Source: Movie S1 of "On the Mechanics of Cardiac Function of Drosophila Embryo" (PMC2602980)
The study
The authors film the beating tubular heart of living Drosophila embryos (about stage 17) with a fast line-scanning confocal microscope and track individual cardiac cells to study how the heart pumps. The dorsal vessel is two rows of cardiac cells forming a tube: a wider posterior part (heart proper) and a narrower anterior part (aorta).

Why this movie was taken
It is the basic recording of a normal heart. The embryo carries Toll-nGFP, which puts GFP in the nuclei of cardiac cells. Single panel, enhanced and colour-coded by GFP intensity: red is high, blue is low. White circles mark cell positions found by the tracking software (local intensity maxima); they are not a biological signal. The wide part of the tube is at the left; no structures are labelled in the frames seen. Imaged at 25°C with a wide pinhole, without z-sections. Frames are 25 ms apart, 5.00 s in total, played in real time. Scale bar 50 µm (printed in the first frame).

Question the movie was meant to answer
How do the cardiac cells and the width of the tube at different positions along it move during heart beats, and how are these movements timed relative to each other?

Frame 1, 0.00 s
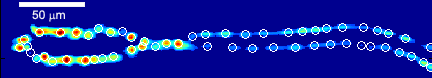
The embryonic dorsal vessel is a simple muscular pump: two rows of cardioblasts enclose a lumen, and Toll-nGFP marks their nuclei, so each nucleus reports where a piece of the wall is. The posterior heart proper forms a wide chamber whose rows meet at its closed posterior end, and the narrower aorta leads toward the head. From other work, the beat at this stage is myogenic: calcium entry triggers actomyosin shortening in the cardioblasts, which narrows the lumen and pushes hemolymph, generally forward. Relaxation, elastic recoil and probably suspensory attachments such as the alary muscles then reopen the tube for filling. The experiment asks how far each cell moves, how much the tube narrows at each level, and whether the regions move together or in sequence.

At this instant the chamber is open, its opposing rows about 20 µm apart, though one frame cannot tell whether it is full, filling or emptying. In front of it the rows converge until their nuclei nearly merge, at the heart–aorta junction. A contractile cell pair is described as a valve there (PMC5044875), but the specialised valve cells differentiate only in the larva (PMC13156796). Whether this narrow junction is permanent or a local contraction is also open. The aortic rows beyond are separated by roughly 10 µm. The stronger signal in the heart may reflect focus or reporter level, not activity.

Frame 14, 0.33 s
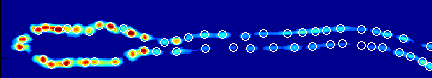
The heart is in diastole, and the wall is reopening as the cardioblasts relax. At the heart–aorta junction, the facing nuclei separate from about 4 to 10 µm, quickly over the first 0.15 s and then more slowly. This slowing fits elastic recoil and outward tension, probably helped by suspensory attachments, approaching a balance. The chamber is refilling too: its front widens most, from about 19 to 27 µm, while its middle and rear gain only 3–4 µm. Just in front of the junction, the apparently merged rows resolve into two only at about 0.25–0.30 s, leaving roughly 7–8 µm between them. Opening therefore appears to proceed from the heart into the posterior aorta, while the aorta farther forward barely changes.

The near-merger of the rows was thus a contracted state left by an earlier beat, although the junction stays much narrower than the chamber even as it relaxes. Whether it is a valve or simply the last region to relax remains unclear. Several nuclei near the junction brighten as the wall moves, probably by entering better focus, since reporter expression cannot change this fast.

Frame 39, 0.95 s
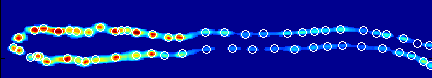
The heart rests in diastole for about half a second, then starts a beat abruptly. Until 0.85 s the cardioblasts hold their positions to within a slow creep of 1–2 µm, consistent with relaxed walls whose recoil and tension are balanced. From about 0.90 s the whole chamber narrows at once: by 0.95 s its front has gone from about 29 to 21 µm and its rear from 27 to 22 µm, while its posterior tip has moved backward and the junction nuclei forward by roughly 3 to 6 µm each. The heart thus becomes slimmer and longer, as expected if circumferential shortening squeezes a fluid-filled tube.

At the same time the junction widens from about 9 to 14 µm and the posterior aorta by 1–2 µm, while the farther aorta barely moves. Displaced hemolymph probably pushes the junction open, though axial pull by neighbouring cells could contribute; flow itself is unseen. The regions therefore move in opposite directions, not as one.

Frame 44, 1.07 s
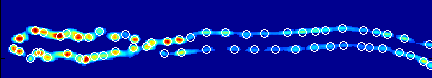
The contraction now reaches the heart–aorta junction, with successive cardioblasts shortening in sequence. The chamber narrows unevenly: its front reaches about 13 µm by 1.07 s, while its middle and rear have stalled near 16 µm since 1.05 s. The last nuclear pairs before the junction close later and further: one goes from about 17 to 6 µm, and the next, which speeds up as the others slow, from about 13 to 4 µm until the nuclei nearly touch. This lag fits excitation spreading forward from cell to cell, probably through gap junctions, although a valve-like cell pair or regional differences in wall load could also delay closure.

Just ahead, the posterior aorta begins to narrow. The aorta farther forward had widened by about 1.5–2 µm by 0.98 s and holds there, as if stretched by the ejected fluid. Hemolymph is probably being driven forward, with the pinched junction limiting backflow, but neither flow nor a complete seal is visible. The posterior tip holds its position while the junction nuclei start to shift back, so the lengthening phase has ended.

The junction's earlier opposite motion was therefore a brief widening before its own delayed contraction.

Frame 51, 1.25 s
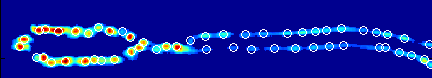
The heart is moving into diastole while the posterior aorta just ahead is still contracted, so relaxation appears to follow contraction forward along the tube. The rear half of the chamber starts widening at about 1.08–1.10 s, the front half only after 1.15 s, and the two reach about 23 and 22 µm from about 16 and 12 µm. The posterior tip moves forward and the junction nuclei backward by roughly 4 to 6 µm, so the heart shortens as it widens, reversing its systolic lengthening.

Meanwhile the facing nuclei just ahead of the junction, about 9 µm apart, merge by 1.15 s and stay together. Farther forward the rows draw in by about 3 µm, which only returns them from their widened state to their resting spacing near 10 µm; the distant aorta barely moves. The closing wave of this beat thus stops just ahead of the junction. Closure across several cell pairs favours a travelling contraction over a lone valve pair. The closed segment probably limits backflow while the chamber refills, perhaps through ostia, though neither flow nor ostia are visible.

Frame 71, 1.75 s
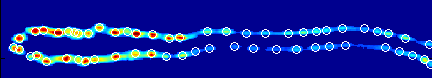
The heart finishes one filling phase and begins the next beat. Relaxation continues forward: the junction nuclei part first, reaching about 9 µm by 1.42 s and then slowing toward 11 µm. The merged pair ahead separates at about 1.50 s and reaches roughly 9 µm by 1.68 s. Reopening therefore follows the same heart-to-aorta order as closure, and the same order as after the previous beat.

By 1.75 s the front half of the chamber has abruptly narrowed from about 28 to 19 µm, while its posterior tip moves backward and the junction nuclei forward by roughly 3–6 µm. The cell pairs at the junction spread to about 13–14 µm, the posterior aorta widens slightly and the mid-aorta gains about 1 µm. This repeated opening, much faster than the preceding recoil, supports a push by displaced hemolymph, though axial pull remains possible and flow is unseen. The foremost aorta stays nearly still.

This beat starts about 0.8 s after the last, following a shorter rest than before, so the pacemaker interval probably varies.

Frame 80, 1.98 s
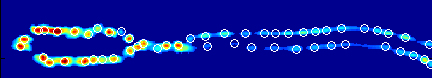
The contraction sweeps out of the heart into the posterior aorta, while the chamber behind it already refills. The front chamber narrows from about 19 to 13–14 µm by 1.85 s. The next pair reaches its minimum of roughly 5 µm near 1.90 s, and three pairs farther forward bring their nuclei together between about 1.88 and 1.95 s. Their staggered closure suggests a wave travelling at very roughly 0.3–0.4 mm/s, fitting cell-to-cell excitation, although regional loading could also affect timing.

From 1.90 to 1.98 s the front chamber rebounds to about 20 µm. Its posterior tip moves forward and the junction nuclei shift backward, so the heart again shortens as it widens. The first pair to close is already separating, while those ahead remain shut, probably limiting backflow during filling; flow is unseen. Just beyond them the aorta narrows from about 12 to 7–8 µm, well below its resting width, although the distant aorta barely moves. The first beat never narrowed this segment below rest, so the same sequence now carries the contraction farther forward.

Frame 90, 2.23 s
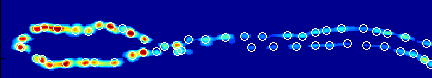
The chamber finishes refilling while the contraction travels on into the aorta. The front chamber widens from about 20 to 26 µm by 2.05 s, then levels off near 27 µm, the fast-then-slow course expected of elastic recoil. The junction pair opens steadily to about 16 µm. The next pair stays nearly closed until about 2.05 s, then parts to about 9 µm. Farther forward, the merged nuclei only start to separate by 2.23 s.

Relaxation thus again spreads forward, behind a contraction still advancing. Posterior aortic nuclei about 7 µm apart at 1.98 s merge by about 2.15 s. The mid-aorta narrows from roughly 11 to 7–9 µm, earlier near the heart and later ahead. This sequence supports cell-to-cell spread of excitation, although passive narrowing as pressure falls could contribute. The closed segment probably limits backflow; flow is unseen.

The wave's reach therefore differs between beats: the first stopped just ahead of the junction, whereas this one runs into the mid-aorta, though the foremost aorta stays nearly still.

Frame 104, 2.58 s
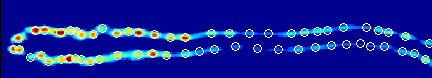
The heart finishes diastole from back to front, then fires its next beat. Until 2.52 s the chamber holds near 25–27 µm while relaxation ends in the aorta: the closed nuclear pair ahead of the junction separates from about 4 to 8 µm, and the next pair from merged to about 8 µm, both slowing as elastic recoil would.

By 2.58 s the front chamber has abruptly narrowed from about 26 to 19 µm. Its tip moves backward and the junction nuclei forward by roughly 3–5 µm. One pair behind the junction stays near 17 µm, while those ahead spread to 12–14 µm, leaving the tube more even in width. The mid-aorta gains about 2 µm and the foremost aorta less, in far less time than recoil took. This graded widening fits a pulse of hemolymph stretching relaxed walls; flow is unseen.

The last two beats each started about 0.8 s after the one before, so the pacemaker now looks fairly regular.

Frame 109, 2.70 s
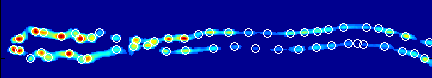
The contraction moves forward out of the chamber, and successive cardioblast pairs at the heart–aorta junction close one after another. The chamber narrows nearly in unison until 2.65–2.68 s, when its rear and middle stall near 15 and 14 µm, but its front goes on narrowing to about 10 µm at 2.70 s. This is a stronger squeeze than in the first two beats, which left the middle near 16–17 µm and the front near 13 µm. Mid-chamber nuclei that earlier held their place also slide forward by 4–5 µm, perhaps pulled by the stronger contraction or by a body movement. The pair that was still about 17 µm apart reaches 4–5 µm by 2.70 s. The next pair, fastest between 2.65 and 2.68 s, goes from 13 µm until its nuclei nearly merge.

The two pairs beyond hold their widened state until about 2.65 s, then narrow to 8–10 µm, the farther one slightly later. This delay gives roughly 0.3–0.4 mm/s, supporting cell-to-cell spread of excitation in a third beat. The aorta farther forward has not yet begun to narrow.

The junction nuclei begin shifting backward while the posterior tip holds still, so the heart's shortening may start at its front. One nucleus there fades from view, probably by leaving focus as the wall bends.

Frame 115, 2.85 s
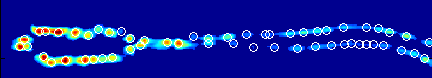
The chamber now refills while the contraction travels on into the aorta, so relaxation and contraction occur together in neighbouring segments. The front of the chamber, at its minimum of about 10 µm until 2.73 s, springs to about 20 µm, while the rear and middle widen from about 15 to 20–22 µm, slowly until 2.80 s and then faster. The pair at the front of the chamber opens ahead of the nearly closed junction pair, which starts parting only after 2.78 s, reaching roughly 8 µm. The junction nuclei drift backward first and the posterior tip moves forward only at about 2.75 s, supporting the earlier suggestion that the heart's shortening starts at its front. The mid-chamber nuclei also slide back to their resting places.

Ahead, posterior aortic nuclei about 9 µm apart merge by 2.75–2.78 s. The next two pairs narrow later, from 10–12 to about 4–5 µm, mostly after 2.78 s, and the aorta beyond loses only about 2 µm. Closure well below resting width favours active, cell-to-cell contraction at roughly 0.3–0.4 mm/s over passive deflation. The longer closed segment probably limits backflow into the filling chamber, though flow is unseen.

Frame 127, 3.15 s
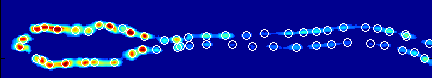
The contraction reaches its forward limit in the mid-aorta and fades, while the heart behind it settles into diastole. The front chamber widens from about 20 to 25 µm by 2.95 s, then slows toward 27 µm. The two pairs leading into the junction open from roughly 8 to 15 µm and 4 to 9 µm, slowing as elastic recoil meets outward tension.

Mid-aortic nuclei narrow from about 10 to 5 µm between 2.85 and 2.93 s and stay there until about 3.00 s. Their closure follows the junction's by roughly 0.2 s over some 90 µm, so the wave averages about 0.4–0.5 mm/s, no slower than near the junction. The next segment loses only about 2 µm, and the foremost aorta stays still, perhaps because its cells contract more weakly.

Reopening is less orderly than closure. The merged pair just ahead of the junction resolves only by 3.10 s, after a pair farther forward, while the mid-aorta is already widening. This qualifies the earlier strictly forward order of relaxation, although closely apposed nuclei are hard to resolve. Local wall tension or returning hemolymph may help set reopening time; flow is unseen.

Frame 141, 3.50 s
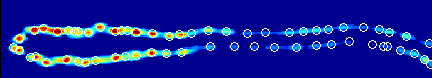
The heart waits in diastole while the posterior aorta finishes relaxing, then starts its fourth recorded beat. Until 3.45 s the chamber stays near 25 µm. The last-reopened pairs ahead of the junction part from about 6 to 9 µm by 3.28 s, then creep toward 10 µm, the decelerating course expected of recoil meeting outward tension.

By 3.50 s the chamber has abruptly narrowed to about 20 µm at both rear and front, so its cardioblasts shorten almost together. Its posterior tip moves backward and the junction nuclei forward by roughly 3–6 µm. The last chamber pair and those ahead spread to about 11–14 µm, the gain fading to under 1 µm in the mid-aorta. This graded widening again suggests displaced hemolymph stretching walls that are still relaxed; flow is unseen. No closing wave has left the chamber yet.

This beat starts about 0.9 s after the last, so the pacemaker is slightly less regular than the earlier 0.8 s intervals suggested.

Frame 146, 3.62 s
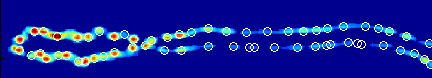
The fourth contraction moves out of the chamber and pinches the heart–aorta junction, repeating the earlier sequence. The chamber narrows nearly in unison, its front from about 22 to 14–15 µm and its rear from 22 to 16 µm by 3.60 s, then slows toward its minimum; its middle stops near 18 µm, a weaker squeeze than in the third beat. Nuclear spacing at the front therefore only halves from diastole and falls by about a third to two fifths elsewhere, so the heart probably keeps some hemolymph at end-systole.

At the front, the last chamber pair closes steadily from about 17 to 6–7 µm. The next pair holds near 14 µm until 3.52 s, then closes fastest between 3.55 and 3.60 s until its nuclei nearly touch. The two pairs beyond stay near 13 µm until about 3.57 s before narrowing to 10–12 µm, again fitting excitation spreading from cell to cell at roughly 0.3–0.4 mm/s. The posterior aorta just ahead remains slightly widened, probably by displaced hemolymph; flow is unseen.

The junction nuclei already shift backward by about 2–4 µm while the posterior tip holds still. This second clear example strengthens the idea that the heart's shortening starts at its front, perhaps because the contracting junction pulls or recoils rearward.

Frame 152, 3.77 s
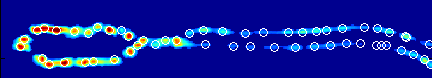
The chamber turns from contraction to filling while the wave it launched closes the aorta just ahead of the junction. Relaxation starts at the rear: the posterior tip moves forward about 3 µm, mostly by 3.70 s, while the rear of the chamber widens from about 16 to 19 µm. The front chamber stays near 14–15 µm until 3.70 s, then springs to about 24 µm by 3.77 s. Chamber cells thus contract almost together but let go slightly from back to front, as in the second beat.

Farther forward, the last chamber pair opens from about 5 to 11 µm, but the next pair stays nearly shut and is carried back about 5 µm. The two pairs ahead close in turn, from roughly 9 and 11 µm until their nuclei merge at about 3.67 and 3.70 s. This stagger again fits cell-to-cell excitation. The next segment only falls from its widened 13–14 µm to about 11 µm, a resting spacing, so the wave stops here as it did in the first beat, instead of closing this segment as in the second and third. The closed stretch probably limits backflow as the chamber refills, though flow is unseen.

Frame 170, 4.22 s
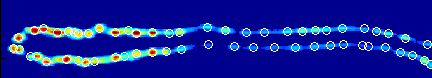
The heart completes a short diastole and begins its fifth beat. The front chamber widens from about 21 to 25 µm by 3.85 s and plateaus, while relaxation passes forward: the junction pair parts from about 3 µm after 3.77 s, the next pair by 3.85 s, and the third, still merged then, by 3.93 s. All slow near 8–11 µm, as expected of recoil. This restores the forward order that was blurred in the third beat.

The aorta just ahead narrows by only about 1 µm, so this contraction seems to fade sooner than the third, perhaps through weaker activation or a different load.

By 4.22 s the chamber narrows to about 17–20 µm. Its tip moves backward and the junction nuclei forward by roughly 3–6 µm, while the junction and posterior aorta widen by 2–4 µm, probably from displaced hemolymph; flow is unseen. This beat comes about 0.7 s after the last, before the posterior aorta has clearly settled, which confirms a variable pacemaker interval.

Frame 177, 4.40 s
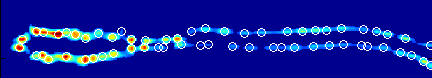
The fifth contraction leaves the chamber and passes through the heart–aorta junction, while the rear of the chamber already begins to refill. The chamber cardioblasts narrow almost together, from about 20–21 to 16 µm in the rear and middle by 4.30–4.33 s and to 13 µm in front by 4.35 s, fast at first and then slowing. By 4.40 s the rear has rebounded to about 17 µm, while the front is still within 1 µm of its minimum, a lag of only a frame or so that again hints at release from back to front.

At the junction, two pairs close from about 13–15 to 5–6 µm by 4.38 s. The next two hold near 12–14 µm until 4.30 s, then narrow to about 4–6 µm by 4.40 s. This delay gives roughly 0.3–0.4 mm/s, so the shorter preceding rest has not visibly slowed the probable cell-to-cell spread of excitation. The posterior aorta just beyond has barely begun to narrow.

The junction nuclei move backward by about 3–5 µm, starting by 4.30 s, before the posterior tip moves forward after 4.35 s. This third example supports shortening that starts at the front, probably through rearward pull or recoil by the contracting junction.

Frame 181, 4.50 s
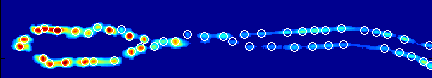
The chamber refills while its contraction wave closes the posterior aorta ahead. The front of the chamber springs open from about 14 to 24 µm, gaining 2–3 µm per frame from 4.42 s. The rear, which let go first, gains less overall and reaches about 23–24 µm. The front thus catches up, as expected of regions released slightly in turn. The junction pair parts from about 7 to 11 µm, while the next opens by only about 1 µm.

Just ahead, the narrowed nuclear pairs merge by about 4.42–4.45 s. Farther forward, one pair goes steadily from about 12 µm to merged by 4.50 s, and the next reaches about 4 µm. The mid-aorta beyond has lost only about 1 µm. Ordered closure at roughly 0.3 mm/s again suits cell-to-cell excitation. The wave has now crossed the segment where the first and fourth beats stopped, as the second and third also did. It does so after the shortest interval so far, whereas the fourth followed the longest measured one, so a short filling time does not explain a short reach. The closed stretch probably limits backflow; flow is unseen.

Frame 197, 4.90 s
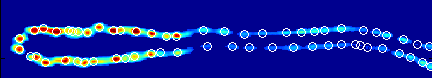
The heart completes another short diastole and fires its sixth beat while the posterior aorta is still reopening. The front chamber widens from about 24 to 27 µm by 4.62 s, then holds near 28 µm until 4.83 s. Relaxation again passes forward: the pair at the junction opens from about 6 to 11 µm, the merged pair two positions ahead resolves at about 4.65 s and reaches 8–9 µm, and the next resolves only by 4.77 s. The mid-aorta narrows to about 8–9 µm near 4.60 s, some 2 µm below rest, and recovers. This wave therefore fades in the mid-aorta, farther forward than the fourth, which left the mid-aorta at rest.

By 4.90 s the chamber has narrowed to about 23 µm at front and rear alike. The tip moves backward and the junction nuclei forward by roughly 2–5 µm. The junction and posterior aorta jump 2–4 µm wider, less so farther forward. This sudden acceleration over slow recoil again suggests displaced hemolymph, though flow is unseen. The beat follows the last by about 0.7 s, so the pacemaker keeps its faster pace.

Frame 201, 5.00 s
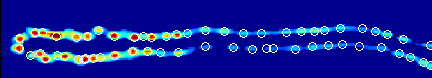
The sixth contraction is squeezing the chamber, but it has not closed the heart–aorta junction when the recording ends. The chamber cardioblasts narrow together: the rear goes from about 22 to 17 µm and the middle from 20 to 15 µm. Just behind the junction, the front narrows from 17 to 10 µm, slowing after 4.95 s as its cells near full shortening. The next pair holds at 13 µm until 4.95 s, then starts to close, reaching about 10 µm.

The junction nuclei ahead stay near 12 µm, and the posterior aorta gains at most 1–2 µm, mostly by 4.92 s, then holds. Chamber contraction before junction closure again fits excitation spreading forward from cell to cell. The widened aorta probably holds displaced hemolymph, though flow is unseen. Lengthening has ended: the posterior tip is still, and a few nuclei in one row behind the junction shift back 2–3 µm, weakly supporting shortening from the front.

Onsets 0.7–0.9 s apart give roughly 75 beats per minute.

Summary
The embryonic heart works as a two-part pump: a wide chamber squeezes almost as a unit, and a closing wave then runs forward into the aorta. At 0.00 s the chamber is refilling after an earlier beat. Six beats then start near 0.90, 1.70, 2.53, 3.46, 4.18 and 4.87 s, about 75 per minute. In each, the chamber narrows within 0.1–0.2 s from about 25–29 µm to 14–18 µm in its rear and middle and 10–14 µm in front (the sixth is cut off) while it lengthens. The junction and aorta first widen, probably stretched by displaced hemolymph. In the five complete beats, successive cell pairs at the junction close at roughly 0.35–0.4 mm/s, fitting cell-to-cell excitation. The wave stops just ahead of the junction in the first and fourth beats but runs into the mid-aorta in the second, third and fifth. The chamber refills behind the closed segment (1.25, 1.98, 2.85, 3.77, 4.50 s), which probably limits backflow. Relaxation also spreads generally forward, less orderly near 3.10 s, and slows as recoil would. The foremost aorta barely moves. Neither flow nor calcium is visible.

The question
The movie answers this clearly for nuclear motion, but only partly for pumping. Chamber cells move inward nearly together, while the posterior tip moves backward and the junction nuclei forward by 3–6 µm (0.95, 1.75, 2.58, 3.50 s). The junction and posterior aorta widen as the chamber narrows (1.75 s), and this widening reaches the mid-aorta within about 50 ms, much faster than the closing wave, as a pressure pulse would. The junction then closes about 0.1–0.2 s after the chamber starts (1.07, 2.70, 3.62, 4.40 s). The closed segment coincides with chamber refilling (2.85, 3.77 s), and in the beats that get that far the mid-aorta narrows about 0.2 s after the junction (2.10, 2.90 s). Nuclear spacing only approximates lumen width, some merged nuclei are unresolved, and 25 ms frames limit timing within the chamber.

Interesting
1. The chamber contracts almost in unison, but closure travels visibly from the junction forward. Coupling or excitability may change there. I am confident of the timing, less of the cause. Calcium imaging with and without reduced innexin function would separate conduction from mechanical delay.

2. The wave either stops or passes at one place, the posterior aorta just ahead of the junction. Its nuclei merge in the second, third and fifth beats, after a step that takes about 0.07–0.1 s for some 20 µm, but only return to rest in the first and fourth. Those two followed the longest intervals (0.92 s, and about 1.2 s judged from the refilling at 0.00 s); the others followed 0.7–0.8 s. Coupling may be marginal there and helped by faster pacing, or contraction strength or load may differ. Confidence is high for the difference, low for the link to interval with five beats. Longer recordings with simultaneous calcium and width measurements could test this.

3. The junction nuclei shift backward before the posterior tip moves forward (2.70, 3.62, 4.40 s), so the contracting junction may pull or recoil rearward and help shorten the heart. Confidence is moderate for the order, low for the mechanism; focus changes or whole-tube sliding could contribute, and mid-chamber nuclei do slide forward 4–5 µm in the strong third beat. Laser ablation of junction cells or suspensory attachments, followed in 3D, would test it.

